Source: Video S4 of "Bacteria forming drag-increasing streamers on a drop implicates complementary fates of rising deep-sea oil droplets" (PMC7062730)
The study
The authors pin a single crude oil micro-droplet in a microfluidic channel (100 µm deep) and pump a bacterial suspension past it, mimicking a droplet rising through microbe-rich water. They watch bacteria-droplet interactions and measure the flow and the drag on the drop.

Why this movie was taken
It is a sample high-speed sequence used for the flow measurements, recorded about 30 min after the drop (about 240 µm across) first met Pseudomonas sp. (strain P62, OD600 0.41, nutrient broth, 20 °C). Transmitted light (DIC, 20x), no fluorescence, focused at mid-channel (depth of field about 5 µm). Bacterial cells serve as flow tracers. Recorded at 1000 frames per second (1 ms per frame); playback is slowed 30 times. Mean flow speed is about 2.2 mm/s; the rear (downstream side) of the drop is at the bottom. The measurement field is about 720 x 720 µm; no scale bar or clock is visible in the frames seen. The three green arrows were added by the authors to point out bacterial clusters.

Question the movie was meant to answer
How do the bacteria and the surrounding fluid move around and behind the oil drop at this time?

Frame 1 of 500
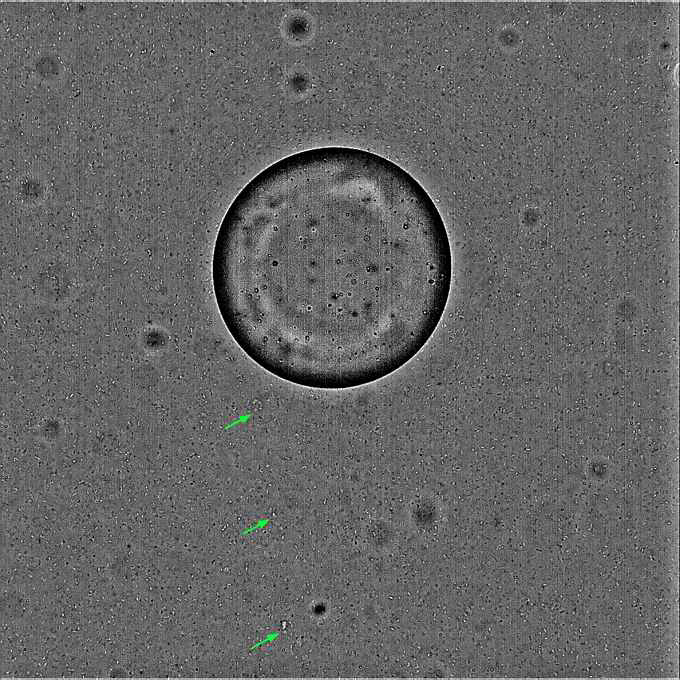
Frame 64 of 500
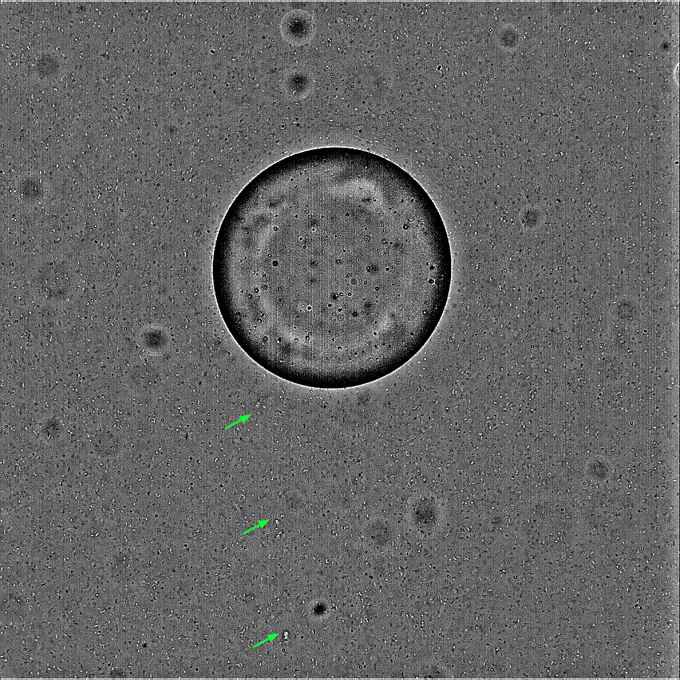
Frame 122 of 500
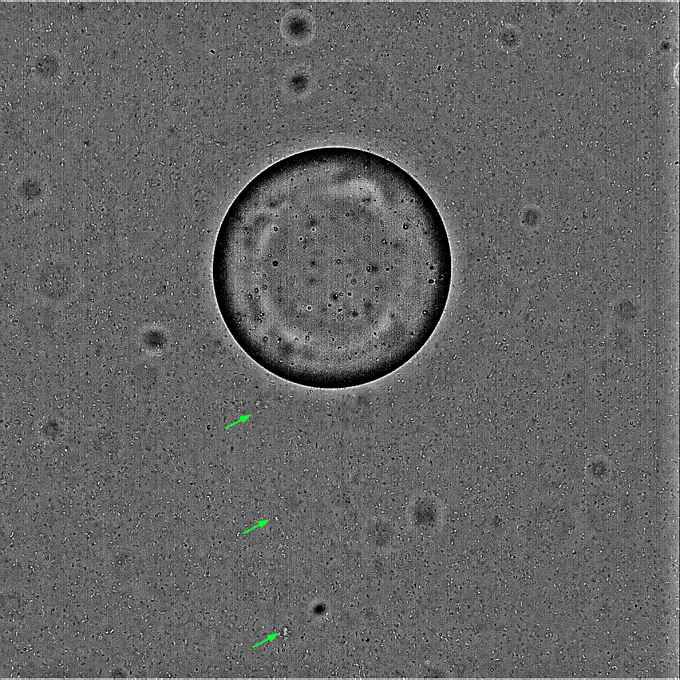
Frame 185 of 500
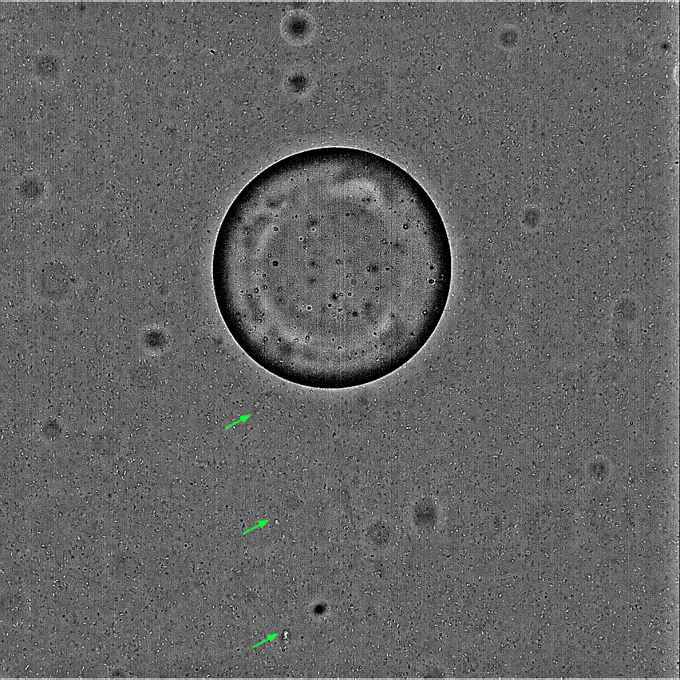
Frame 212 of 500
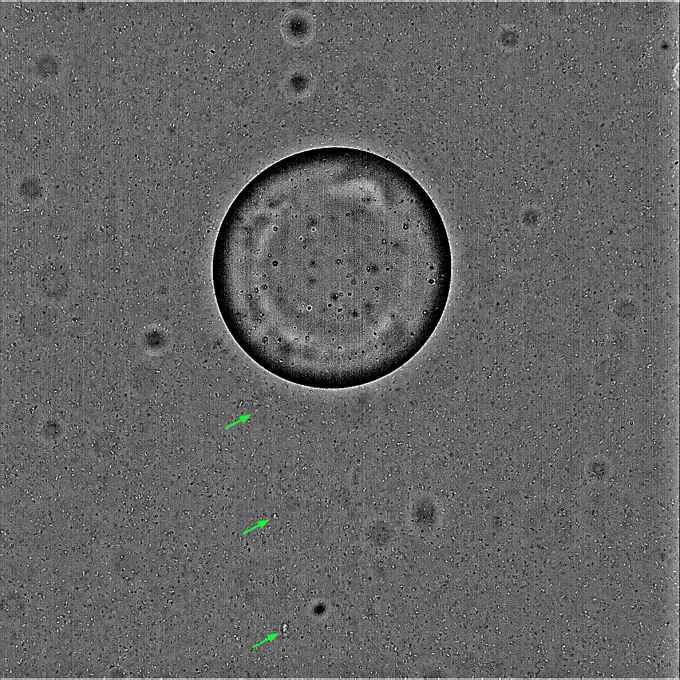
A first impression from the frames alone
The wake is lopsided, slower on the side carrying the threads. The measured flow in the notes is about 0.3 mm/s some 60 µm behind the drop on the streamer side against 0.7 mm/s at the mirror-image place, and 1.1 against 1.5 mm/s some 250 µm behind, while the upstream sides match. Inference: the polymer brakes fluid over a width much larger than the visible clusters, so a few nearly invisible threads may change the drop's drag. For a freely rising drop, a one-sided load could also give a sideways force or rotation; this is speculative.

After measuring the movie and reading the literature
Threads slow one side of the wake
In this one movie of one pinned oil drop, the water close behind the drop moves more slowly on the side where bacterial threads trail, which the paper already maps and explains; a weaker slow lane on the other side is plotted there without comment.

Bacteria on the drop make nearly invisible polymer threads that trail in the current with a few cells stuck on them. Does the water run slower on their side? In this one movie of one drop, yes.

What could not be tested comes first. The clean-drop recordings at 20 and 40 minutes are not supplied, and the two other movies I opened give no usable velocities. The cause therefore rests partly on the authors' published curves.

I removed the static background, correlated the drifting bacteria over 500 frames, and masked every body held in place. Ahead of the drop the inner flow is balanced: 15 of 30 row-blocks lean right. Behind it the thread side is slower in 70 of 70 row-blocks, which overlap and so are not independent. The mean difference is 0.09 to 0.27 mm/s. At the first reader's two places I find 0.36 against 0.65 mm/s and 0.90 against 1.41 mm/s. The slow minima sit where held clusters lie.

The wider reading is only partly right. The slow band is much broader than a cluster but ends 64 to 85 µm from the axis. Beyond that the thread side is faster, again in 70 of 70 row-blocks. I infer that water is diverted round the threads and that wall friction in a 100 µm deep channel limits the reach. One result goes against the first reader's 'upstream sides match': the outer upstream left is slower by up to 0.11 mm/s, so a small inflow bias exists, with the opposite sign to the outer wake.

The paper already reports this. Fig 3 shows a symmetric drop at 20 minutes and a left-sided slow zone at 30. The text ties it to streamers. Drag rises about 80% and recovers by 40 minutes. Fig S3C draws the lopsided profile against symmetric curves.

Sideways force or turning of a free drop is untested: this drop is pinned and the published balance is streamwise only. The nearest appendage-drift study excludes the Stokes regime.

One small thing is left. The other side has a weak slow lane about 80 µm from the axis. It is a true minimum in 15 of 15 row-blocks at 297 to 381 µm behind the drop centre, in 3 of 5 at 254 µm, and in none nearer the drop or upstream. Fig S3C has a matching bump without comment. No held body lies along it, and two wall specks flank its start, though other specks cast no clear lane. A third thread is possible, at slightly under even odds.

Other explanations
(a) Off-centre pinning or lopsided inflow. For: upstream outer left slower by up to 0.11 mm/s. Against: upstream inner field balanced (15 of 30), downstream outer sign opposite, and the authors' 20 and 40 min curves symmetric. 0.03.
(b) Held clusters counted as slow tracers. For: unmasked speed drops to 0.31 px/frame at the bottom cluster. Against: difference remains after masking. 0.02 as sole cause.
(c) Compression bias or tilt/depth effects. For: block artefacts in the SD map; lag-1 fast speeds a few percent below lag-3. Against: no upstream counterpart. 0.02.
For the right-hand lane: an unseen third thread 0.45; effect of wall specks or other fixed obstacles 0.2; outflow pattern between threads or another cause 0.35. For specks: two static dark specks (+99 µm, y=259; +51 µm, y=283) flank the lane, and its true minimum only becomes clear at y=297, just past them. Against: eight other static specks were checked, and none cast a clear narrow lane (noisy test, some on steep gradients, one without a downstream value).

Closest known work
PMC7062730 (opened): the same movie, same lopsided wake, before/after controls and drag. Left as new: only the true mid-wake minimum on the right and the measured outer reversal, both small.
PMC6760120 (opened, passages; figure not seen): Fig 5c-d caption gives a velocity map round a drop with two trailing streamers by the same tracking method; likely overlapping.
PMC4220513 (opened, passages): a passive appendage gives rotation and drift, but in separated flow at Re 45-12,000; the authors exclude the Stokes regime, so it does not cover Re 0.4.
PMC8526168 (opening only): simulated Stokes-flow streamer growth behind a pillar.

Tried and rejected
My first draft said the right lane was a local minimum from y=212 and began upstream of the specks; the stricter test does not support that, so the claim and its probability were cut. The depth measure used in a check has a noise floor near 0.05 mm/s (upstream -0.04 on the right, and -0.05 on the left; -0.05 on the left at y=170), so its value at 212 (-0.07) is not convincing. No held body was found along the right lane: autocorrelation maxima 0.08-0.09 at 400-420 px, like background, against 0.30-0.41 on the left threads; this speaks against an in-focus, cell-bearing thread. A slow out-of-focus body near (355, 485) px is about 25 µm right of the axis, not in the lane, and was masked. Speck wobble did not follow the bottom cluster (r -0.16, -0.26). First velocimetry script gave no output; rewritten.

